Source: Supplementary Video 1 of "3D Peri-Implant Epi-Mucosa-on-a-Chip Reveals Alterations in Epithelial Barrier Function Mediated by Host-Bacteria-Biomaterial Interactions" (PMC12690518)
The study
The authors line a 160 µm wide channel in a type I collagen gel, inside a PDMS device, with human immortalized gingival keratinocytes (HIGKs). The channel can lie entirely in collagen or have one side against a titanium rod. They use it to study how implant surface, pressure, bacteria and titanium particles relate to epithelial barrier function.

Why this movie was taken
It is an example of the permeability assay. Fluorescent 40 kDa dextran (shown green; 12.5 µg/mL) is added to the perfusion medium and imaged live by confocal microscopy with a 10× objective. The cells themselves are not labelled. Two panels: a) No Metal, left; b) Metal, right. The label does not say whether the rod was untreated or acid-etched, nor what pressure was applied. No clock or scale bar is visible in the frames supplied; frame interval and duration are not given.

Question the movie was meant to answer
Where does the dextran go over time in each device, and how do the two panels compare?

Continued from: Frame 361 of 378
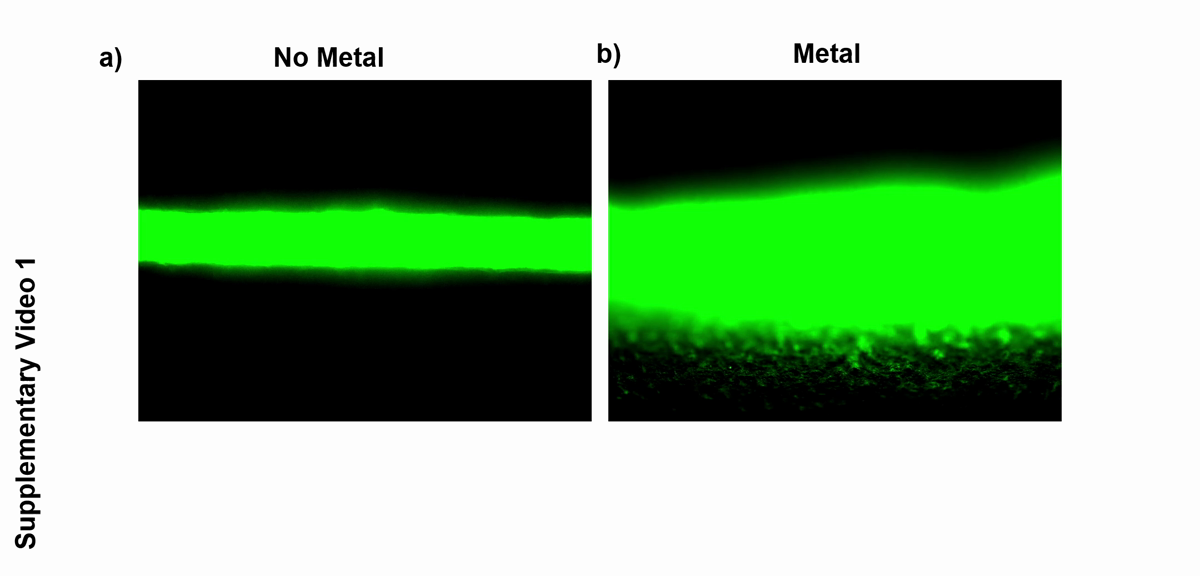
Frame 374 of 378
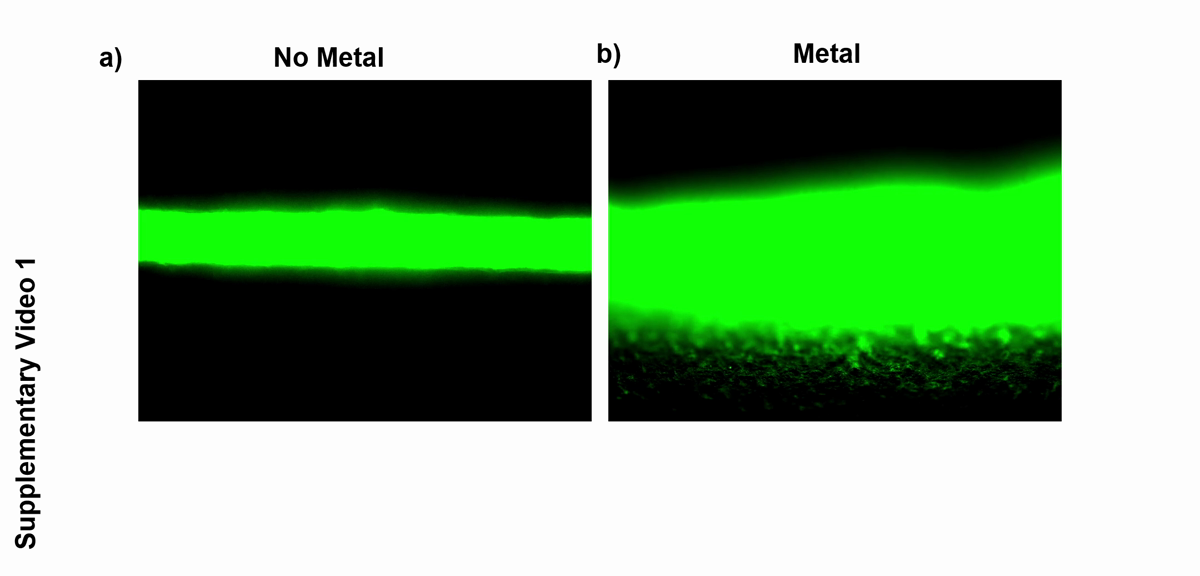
Dextran is still spreading in the Metal device, but very slowly. Over this short interval the haze on the gel side brightened a little along the whole edge, and its outer limit moved outward by about one percent of the column's width, with the saturated core following by less. The advance is slower than in the previous interval but has not stopped, which fits continued seepage through the keratinocyte lining down a flattening gradient; a lumen that is still brightening remains an alternative. Nothing here suggests that the lining has sealed. The specks on the opposite side also brightened slightly without moving. The No Metal clip shows no change, so it is probably still holding its last image.

At this end point, dextran reaches farther beyond the saturated core on the Metal device's gel side than on either side of the No Metal channel. That fits a leakier lining beside metal, but without matched times, exposure and scale, it remains a suggestion. The patchy side still cannot separate tracer along the gel-metal boundary from light scattered by titanium.

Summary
Gingival keratinocytes line a channel in collagen, and their junctions should restrict the 40 kDa dextran perfused past them; tracer that slips between cells can spread easily through the gel. Only frame numbers give the timing.

In the No Metal device, dextran enters at frame 6 and fills most of the lumen by frame 53. A shallow haze then forms beyond both walls, first beyond the scalloped wall (from about frame 60) and clearly on both sides by frame 149, probably slow seepage between many cells. Nothing changes after frame 188, just before the Metal device fills, so the clips probably play in sequence and this stillness is probably a held image.

In the Metal device, dextran enters at frame 205. Its saturated column comes close to the final No Metal width by frames 210–214, is about twice as wide by frame 266, and reaches roughly two and a half times by frame 374, still spreading slowly. A smooth haze deepens on one side, suggesting leakage into collagen. On the other, fixed patches brighten in place, probably at or near titanium. Neither panel shows a jet that would suggest a sudden tear.

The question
The movie answers partly. In No Metal, dextran stays mostly within the channel, with a narrow haze on both sides by frame 188. In Metal, it spreads well beyond its initial column on both sides (frames 210, 266 and 374), and the gel-side haze ends up deeper. Both clips advance at about one image per 4.3 movie frames. Counted from first tracer, the last Metal image (frame 374) has a mid-channel column about 2.6 times as wide as the matching No Metal image, and a gel-side haze about 1.7 times as deep. This suggests a leakier lining in the Metal device, if the recording intervals, magnification and exposure were the same.

The movie cannot give permeability values or locate the failing junctions: the cells are unlabelled, the lumens saturate, the black background may hide faint tracer, and time, scale, exposure, pressure and rod finish are not given. A lumen that keeps brightening could produce much of the haze growth. In other perfused epithelial tubules, leakage is scored as gel signal divided by lumen signal (PMC5557798), which saturation prevents here. One channel per condition is shown. The speckled side cannot separate tracer along the gel-metal boundary from scattered light.

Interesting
1. In the Metal device, dextran also spreads on the side away from the specks. If that side is collagen, barrier weakness may extend beyond the metal contact, perhaps through altered junctions or incomplete cell cover. Confidence: moderate for the spread, low for the cause. Test: stain E-cadherin, ZO-1 and nuclei around the whole wall, and repeat with unsaturated imaging and an inert rod.

2. The Metal gel-side edge advances about twice as far at one end of the channel as at the other (frames 210–374). Higher upstream pressure could drive more leakage there, or the lining could be locally sparse; channel tilt is also possible. Confidence: high for the difference, low for the cause. Test: reverse the flow, vary the pressure and take z-stacks.

3. The specks brighten without moving and appear finer farther from the lumen (frames 210–374). They could be dextran in pockets of a rough surface, uptake by cells, or scattered light. Confidence: high that they are fixed, low on identity. Test: add reflectance imaging and a membrane dye, compare cell-free and smooth rods, then wash out the dextran.

